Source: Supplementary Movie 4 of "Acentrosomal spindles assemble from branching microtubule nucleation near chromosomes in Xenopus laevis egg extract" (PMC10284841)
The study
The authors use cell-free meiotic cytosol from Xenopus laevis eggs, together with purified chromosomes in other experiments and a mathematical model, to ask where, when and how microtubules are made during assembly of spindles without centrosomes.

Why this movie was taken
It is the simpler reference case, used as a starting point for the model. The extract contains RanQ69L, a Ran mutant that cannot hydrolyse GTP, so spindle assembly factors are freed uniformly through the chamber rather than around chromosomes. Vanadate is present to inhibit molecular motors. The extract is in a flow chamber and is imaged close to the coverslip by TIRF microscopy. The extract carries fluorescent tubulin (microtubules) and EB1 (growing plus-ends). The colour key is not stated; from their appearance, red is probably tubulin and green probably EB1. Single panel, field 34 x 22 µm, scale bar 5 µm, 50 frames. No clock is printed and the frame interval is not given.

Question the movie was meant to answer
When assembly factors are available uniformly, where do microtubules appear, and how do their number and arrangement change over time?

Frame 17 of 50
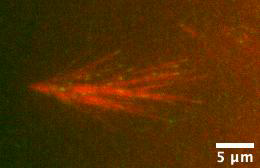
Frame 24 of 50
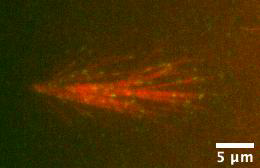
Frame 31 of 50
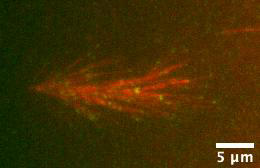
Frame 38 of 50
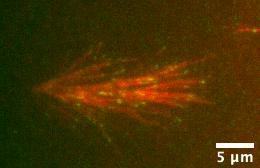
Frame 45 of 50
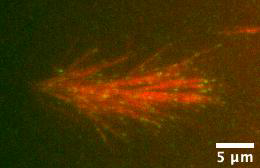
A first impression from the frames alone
The network multiplies without advancing: length stays near 24-25 µm while polymer and plus-ends increase. Seen: the front advances about 1.6 µm per frame until about frame 16. Most of the fan then stays 23-25 µm long until about frame 45, while EB1 spots keep rising and tubulin rises strongly after its dip. Individual tips still advance at close to the early rate (upper front tip, frames 35-37). Known: if every microtubule templates daughters along its length, daughters near the front should carry the network outward, unless branching favours older lattice and microtubules are short-lived. Inference: amplification is separated from spreading because branches start mainly toward the rear and lifetimes limit reach. This matters for spindles, since branching alone could then raise density without setting an ever-larger size.

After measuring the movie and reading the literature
Branching microtubule fan pauses its spread, then resumes
In the one movie of this kind, a self-branching fan of microtubules in frog egg extract stopped getting longer for about 24 frames while its growing tips became about 1.6 times more numerous, then lengthened again; the cause is untested, and the paper already plots a non-advancing late state averaged over ten fans.

What decides the cause was not testable here: there is no depth information, frames are too far apart to follow comets, and branch births cannot be mapped. The one test of my preferred cause that I could run, the sharpness of the front, went against its simple form. What follows is one fan in one movie.

When a microtubule sprouts daughters along its side, they grow the same way and should carry the fan forward. Here the front moves about 1.65 µm per frame to frame 16 (two highest thresholds), then between -0.04 and +0.08 µm per frame in frames 18-41, in 8 of 8 threshold and brightness settings. EB1 spots independently show the same fixed reach, and their number rises 1.59-fold (CI 1.36-1.86) with few false spots. So the core observation is real.

It needs three corrections. It is a pause: from frame 41 the front advances again at about 0.3 µm per frame. Tubulin dips during the stall and rises most when the front restarts, and polymer shifts forward within the fan. Tip speed and branch sites cannot be read: Figure 3a matches frame 42 by eye, and its 31.5 min label implies about 45 s per frame, an inference that makes one step longer than a comet can be traced.

Why did it stop? In toy simulations, uniform branching at the paper's B=1.7, a cap on births, and local crowding all kept advancing. Two-step branching, the first reader's idea, did too, except when starved of sites, which left only 4-6 microtubules. A growing rear source with too few daughters ahead does stall, but was built to, and at published growth rates its edge is about five times softer than the fan's (11.1 against 2.2 µm). Short runs at the tips, tips leaving the imaged layer, or an obstruction could sharpen it. Comets do not dim before 24 µm and injected ones are found beyond, against simple lift-off; the few spots seen beyond 24 µm are weak, which is for it. I give rear-weighted nucleation and a layer or obstacle limit about 35% each.

The paper already plots a non-advancing plus-end profile for ten fans and blames limited nucleators, with mean number constant, and Figure 4c shows number rising within bounded reach near chromosomes. Rear-biased branching (PMC6519983) and the finite-size rule (PMC5814149) are published. What remains is number rising at fixed length, then a restart, in one fan with uniform factors. None of 3 other movies opened is a matched test.

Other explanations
1. Imaging-layer exit or a local obstruction, about 35%. For: the sharp edge; one fan; no z data; the few EB1 spots at 24-28 µm are weak (median 11-11.5 versus 14-16 nearer; n=11-12 per window, close to threshold). Against: spots do not dim up to 24 µm, an injected comet of amplitude 30 at 24-28 µm was found 120/120, single microtubules are visible near x=28-30 µm, and the front restarts.
2. First reader's mechanism alone (age-biased branching, short lifetimes), about 10%. Toy two-step runs with B=1.7 delayed but did not stall the front (29 to 99 µm between 12 and 35 min; capped 29 to 103); a site-limited version stayed at 24-32 µm but with only 4-6 microtubules. Rear bias is published (PMC6519983); not measured here.
3. Shortage of nucleators (the paper's reason) or slower tubulin growth alone, about 15%. For: timing; slow growth gives a sharper edge. Against shortage: ends still multiply, and a capped birth rate held N near 60 while the front went on to about 150 µm. Plus-end speed could not be measured.
4. Drift, bleaching, focus, display, about 5% for the stall. Background tubulin falls (135 to 85-95), but normalising leaves the stall, and frame differences show no duplicates. Focus may contribute to the frame 21-28 tubulin dip.

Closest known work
Nearest: PMC10284841 (source, opened): same fan; average stationary plus-end profile with constant mean number. Left as new: in this fan the number rises 1.59-fold during the stall and the front later restarts.
PMC6519983 (opened, passages; Thawani 2019): same RanQ69L, vanadate, TIRF assay; branching biased to older lattice, dead zone near plus-ends; lengths normalised. No stall in the passages read.
PMC5814149 (opened, passages; Decker 2018): finite size needs fewer than one new microtubule per peripheral microtubule; RanQ69L instead gave wave-like growth of pre-existing structures.
PMC5207775 (opened, passages; Ishihara 2016): stationary versus travelling asters with a local carrying capacity, interphase.
PMC10881172: found in search, not opened.

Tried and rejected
EB1 cross-correlation for speed: weak peak beside a subtraction trough, unused. In checks the peak finder altered its input image, which spoiled a check's amplitudes and made its control counts and a check's injections unsafe; a check redid counts, false spots, amplitudes and injections on copies. Counts were unchanged within 1; injection recovery at amplitude 20 was lower at some positions, so faint comets are under-counted in the dense fan. A check's bright/faint ratio used a threshold with 5-13 false spots and is dropped. Low-threshold early slopes were unreliable. The 45 s interval rests on an eye match and a clock starting with the movie; Movies 2 and 3 start at 15 min, so it could be shorter. Toy models are one-dimensional and lose a microtubule instantly at catastrophe. My first draft gave the preferred cause 50%; the edge test cut it to 35%.

